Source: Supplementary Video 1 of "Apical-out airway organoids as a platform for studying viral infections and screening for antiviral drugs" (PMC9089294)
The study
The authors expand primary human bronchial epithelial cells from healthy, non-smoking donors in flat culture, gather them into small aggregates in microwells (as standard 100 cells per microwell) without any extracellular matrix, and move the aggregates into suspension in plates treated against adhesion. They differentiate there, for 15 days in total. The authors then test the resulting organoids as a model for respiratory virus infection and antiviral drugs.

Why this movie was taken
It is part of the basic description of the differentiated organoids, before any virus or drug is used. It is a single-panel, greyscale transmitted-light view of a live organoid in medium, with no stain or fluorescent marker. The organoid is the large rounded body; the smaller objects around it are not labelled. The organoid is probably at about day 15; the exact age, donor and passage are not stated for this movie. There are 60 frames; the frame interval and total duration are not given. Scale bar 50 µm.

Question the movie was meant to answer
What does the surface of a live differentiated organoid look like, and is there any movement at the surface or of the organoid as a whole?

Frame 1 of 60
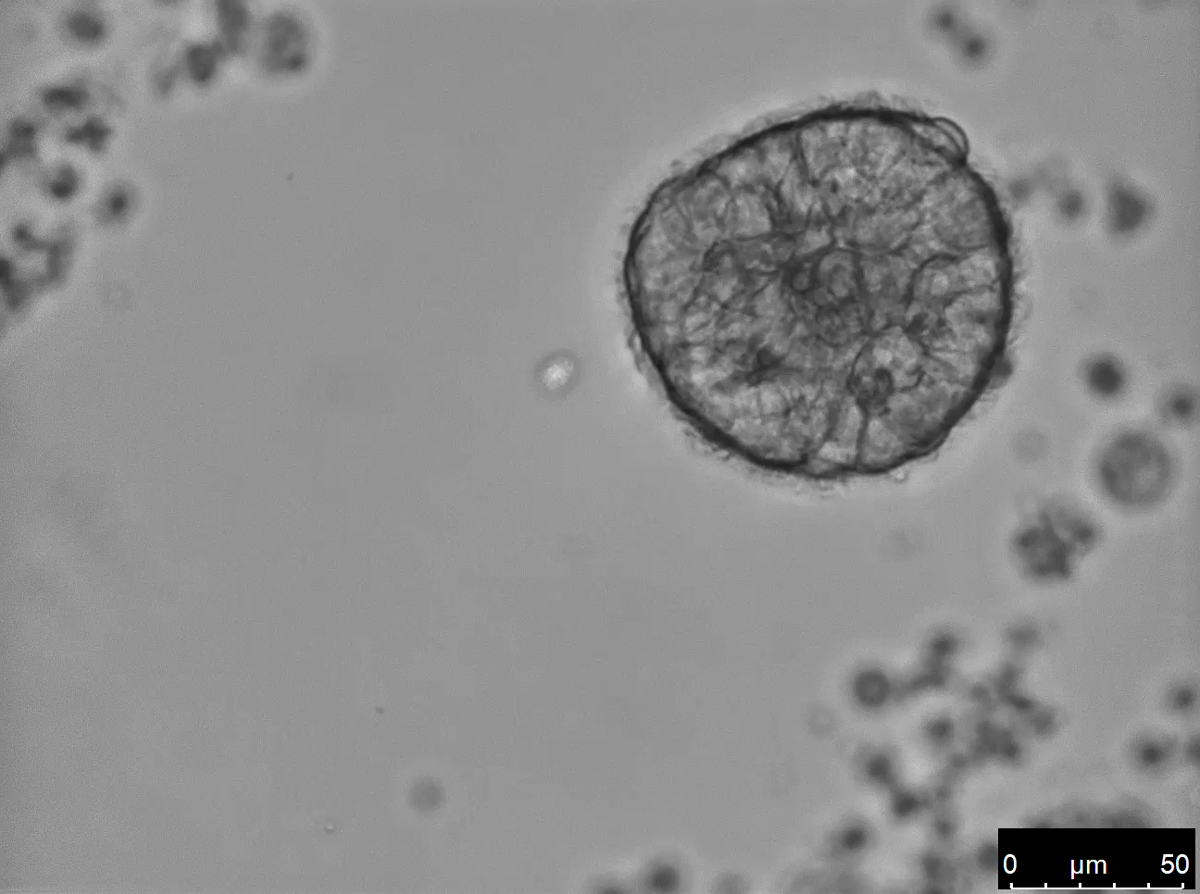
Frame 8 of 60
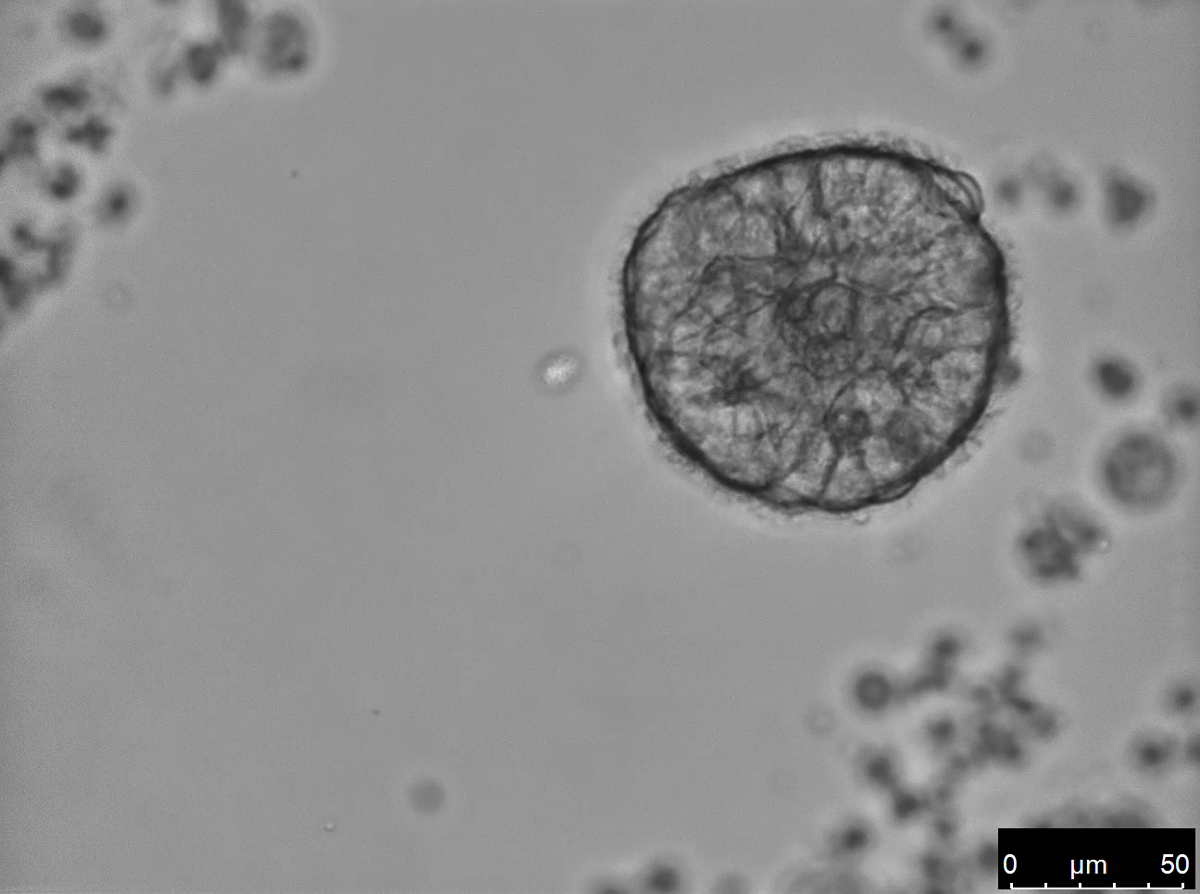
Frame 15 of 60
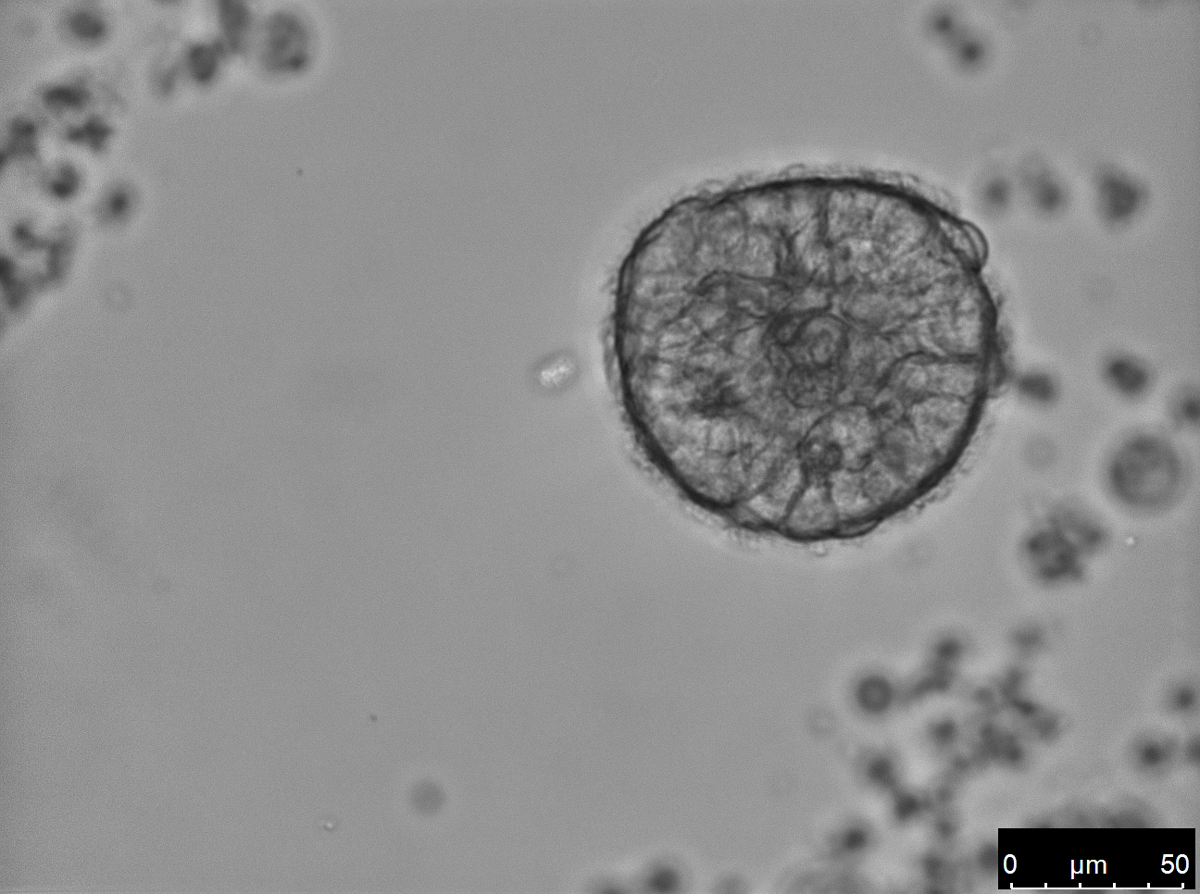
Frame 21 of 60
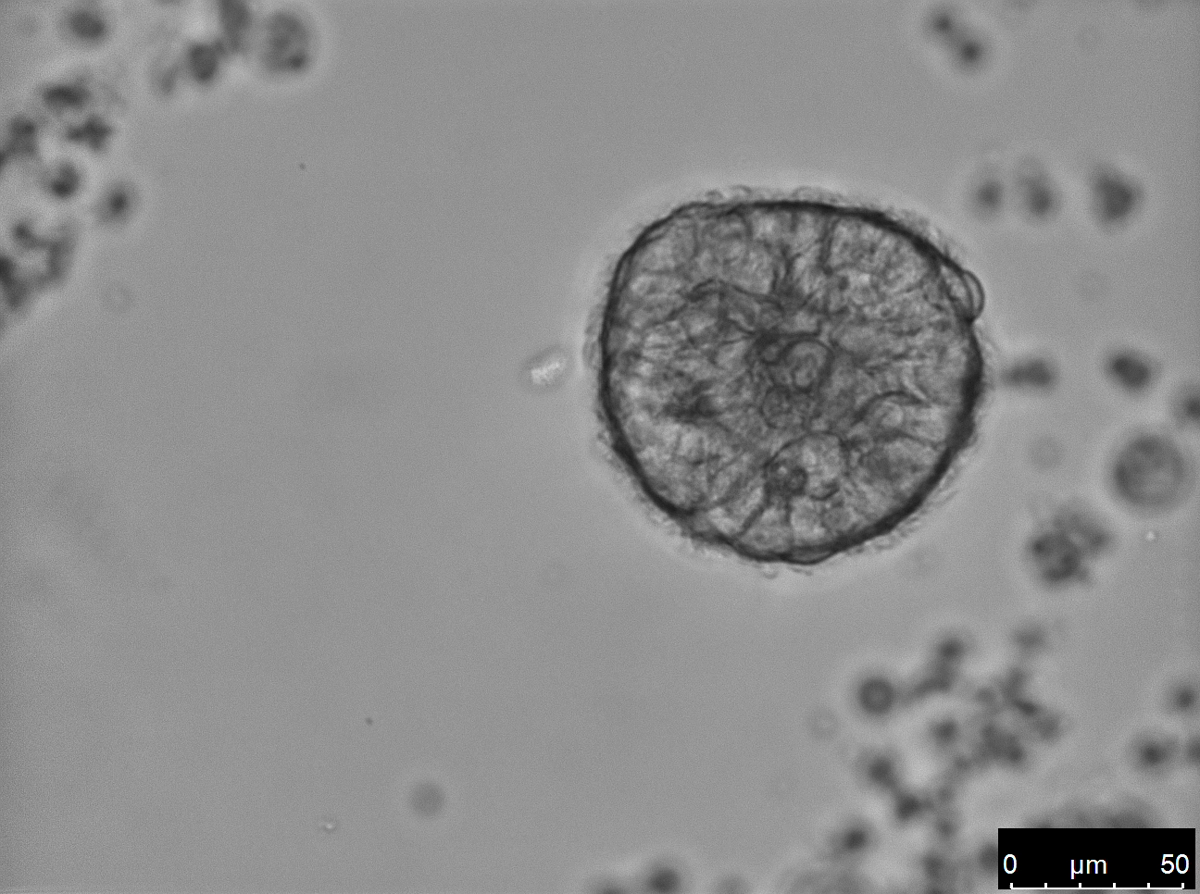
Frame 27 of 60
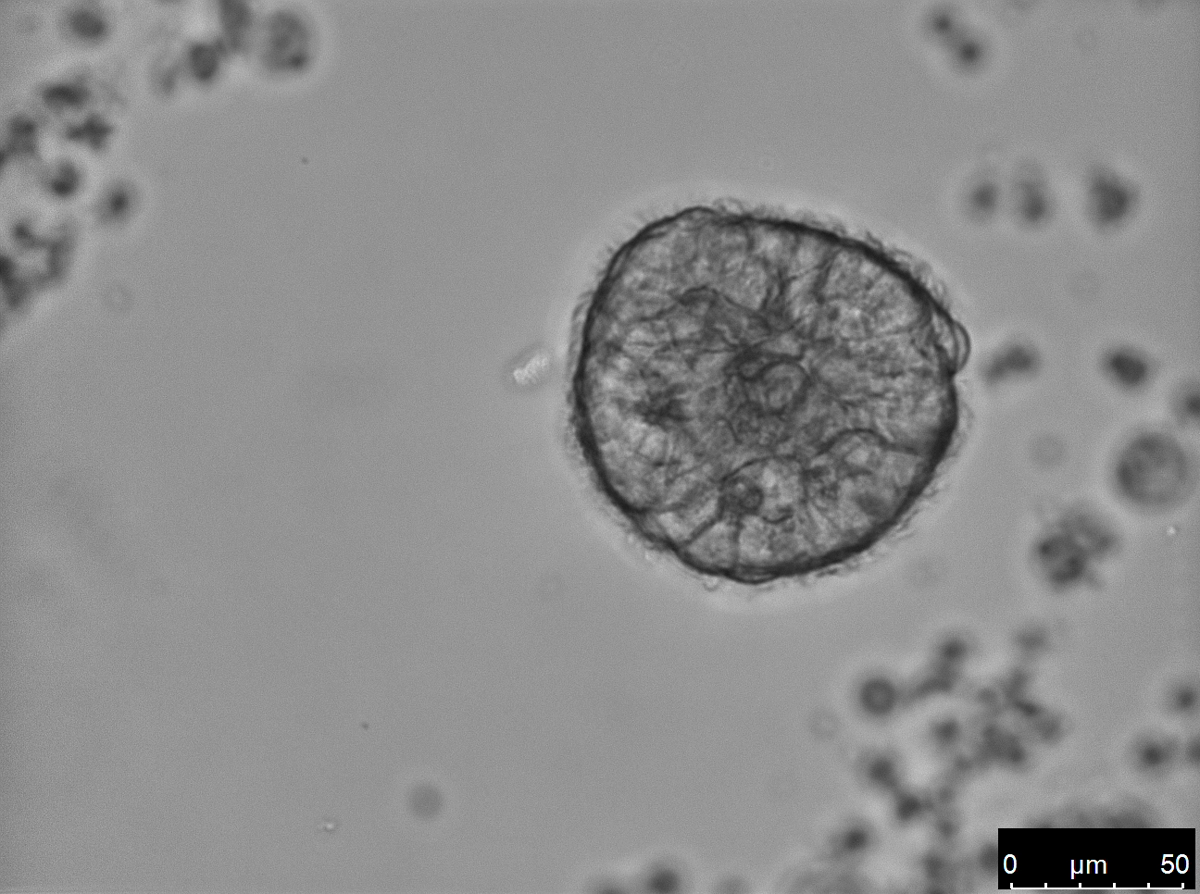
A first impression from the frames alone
The organoid turns about a nearly stationary point on its own rim. The centre travels about 86 µm while the body turns about 87°. This gives a path radius near 57 µm, close to the organoid's own radius. The instantaneous pivot therefore lies at the rim. Following that rim point by the body's turn, I estimate by eye that it moves only about 20-25 µm, while the opposite flank sweeps the farthest. The notes describe translation and spin separately and miss this coincidence. Two mechanisms compete. The first is lopsided ciliation: in standard low-Reynolds theory for a sphere with surface slip, one small pushing patch on the equator gives a path radius of about two thirds of the body radius, and a broader one-sided patch gives a larger value, so a ratio near one is natural. The second is a soft tether, such as a mucus strand or plate contact at the pivot. One-sided drive predicts that the strongest cilia lie on the flank past the bleb, which is where loose material was seen slipping against the turn.

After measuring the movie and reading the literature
Ciliated organoid swings around its own rim
In one movie, a ball of human airway cells covered in beating cilia does not spin about its middle but swings like a door around a spot on its own edge, which stays within a few micrometres while the far edge sweeps about 150 micrometres; what sets that spot is not known.

In the one movie available, one ball of human airway cells with outward-facing cilia swings like a door hung on its own edge. It turns 87° while its centre travels about 83 µm; path over turn is 0.97 body radii (95% interval 0.95-1.05). The least-moving body point lies on the rim and wanders 0.9 µm RMS, while the opposite rim travels about 167 µm. Averaging the raw frames gives concentric rings round the spot. The first reader's pivot is real and steadier than estimated. Drift, camera shake, tumbling and registration error are excluded.

The cause is untested. The experiments that would settle it (several turns, a focus sweep under the pivot, tubulin and mucin labels) cannot be run here, and the one prediction I could check failed to appear: rim flicker is not stronger opposite the pivot once passing debris is subtracted (p = 0.55). Flicker does not report beat direction, so that test is weak.

A steady pivot need not be an anchor. A swimmer with constant push and twist circles a point fixed in body and lab. Surrogates built from the organoid's own steps are as steady in 18% of runs. The fast wobble speaks against a pin: over 7-21 frames the pivot shakes more than the centre, and angle and position are uncoupled (r -0.06 to 0.12, against 0.98-0.99 for a simulated pin and about 0.5-0.65 for a shaken one). My earlier wobble map was biased by path curvature; this version is not.

Evidence the other way must stand beside it. At 31-41 frames coupling appears (r 0.32-0.46, above its null), the wobble centre shifts a third or more of the way to the pivot, and the pivot's wander levels off. A soft tether would do this; so would a pushing patch of slowly varying strength. I put unbalanced ciliary drive at 68% and a soft tether at about 22%. The paper's lack of MUC5AC weighs mildly against mucus.

The paper says the cilia propel the organoids and counts motile ones; no figure or supplement page I opened plots motion. Fig. 1D matches frames 19-22, so the organoid is most likely at day 15. AggreBots already measures radius of curvature against body size and describes looping airway spheroids; Anthrobots links circling to lopsided cilia. What remains new is small: one pivot mapped onto one rim, with a stiff pin ruled out.

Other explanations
(1) Compliant tether or light plate contact, about 22%. For: the pivot lies on the rim; slow-scale coupling and levelling wander; the space below the focal plane is not seen. Against: no pinned-rim signature at 7-21 frames, even compared with a shaken pin; nothing visible in plane; no MUC5AC reported, although MUC5B or other mucus was not excluded. A stiff pin is rejected for this movie. (2) Wall drag or background flow mainly sets the radius, about 9%. Debris drifts slowly and in mixed directions, so flow alone cannot do it; wall drag is untested. (3) Stage drift or registration artefact, below 1%. A ratio near exactly one may be coincidence: one organoid cannot tell, and AggreBots report radii of curvature over more than three orders of magnitude.

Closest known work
Nearest: PMC12467051 (AggreBots; opened in passages). Human airway ciliated spheroids on a flat plate; measures v, omega, curvature omega/v and log10(radius of curvature / major axis length); most show loop-de-loop motion, some rotate in place; immotile PCD regions change the path. Same quantity as here (a rim pivot is about -0.3 on their scale). PMC10811512 (Anthrobots; opened in passages): a stable circular class; 88% of circular bots fall in the polarised-cilia morphotype; cilia asymmetry across the movement axis in circulars p = 0.048. Same: circular swimming tied to lopsided cilia. Left as new, judged from the passages read: the instantaneous centre mapped in body coordinates onto the rim, its micrometre steadiness, and a wobble test against a pin, all in one organoid. PMC12376695 (opened): straightness and gyration indices. PMC10762242 (opened): cilia movies only; cites Wijesekara 2022, iScience, on rotating apical-out airway organoids, which the search did not return and I have not read. PMC5070036 (Volvox squirmers with swirl; abstract only): related theory for an axisymmetric swimmer.

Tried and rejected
Rejected: stage drift and camera shake; registration error (split halves; synthetic moves); tumbling; stiff pin. Came out against or did not help my reading: cilia flicker not lopsided (p = 0.55), the apparent maximum near the antipode in a check being due to passing debris; slow-scale coupling and wobble pole shifting toward the pivot (31-41 frames); levelling of pivot wander; speed and turn over 6-frame blocks correlate at 0.62, which either mechanism allows. Corrected: in my earlier wobble map Gaussian smoothing leaked path curvature into the residual, inflating the centre and antipode and placing the minimum at (-95,-40), half way to the pivot; the sigma series in a check shows the same leak (minimum reaches the pivot at sigma 6). Savitzky-Golay detrending removes it and moves the short-scale minimum to near the centre.

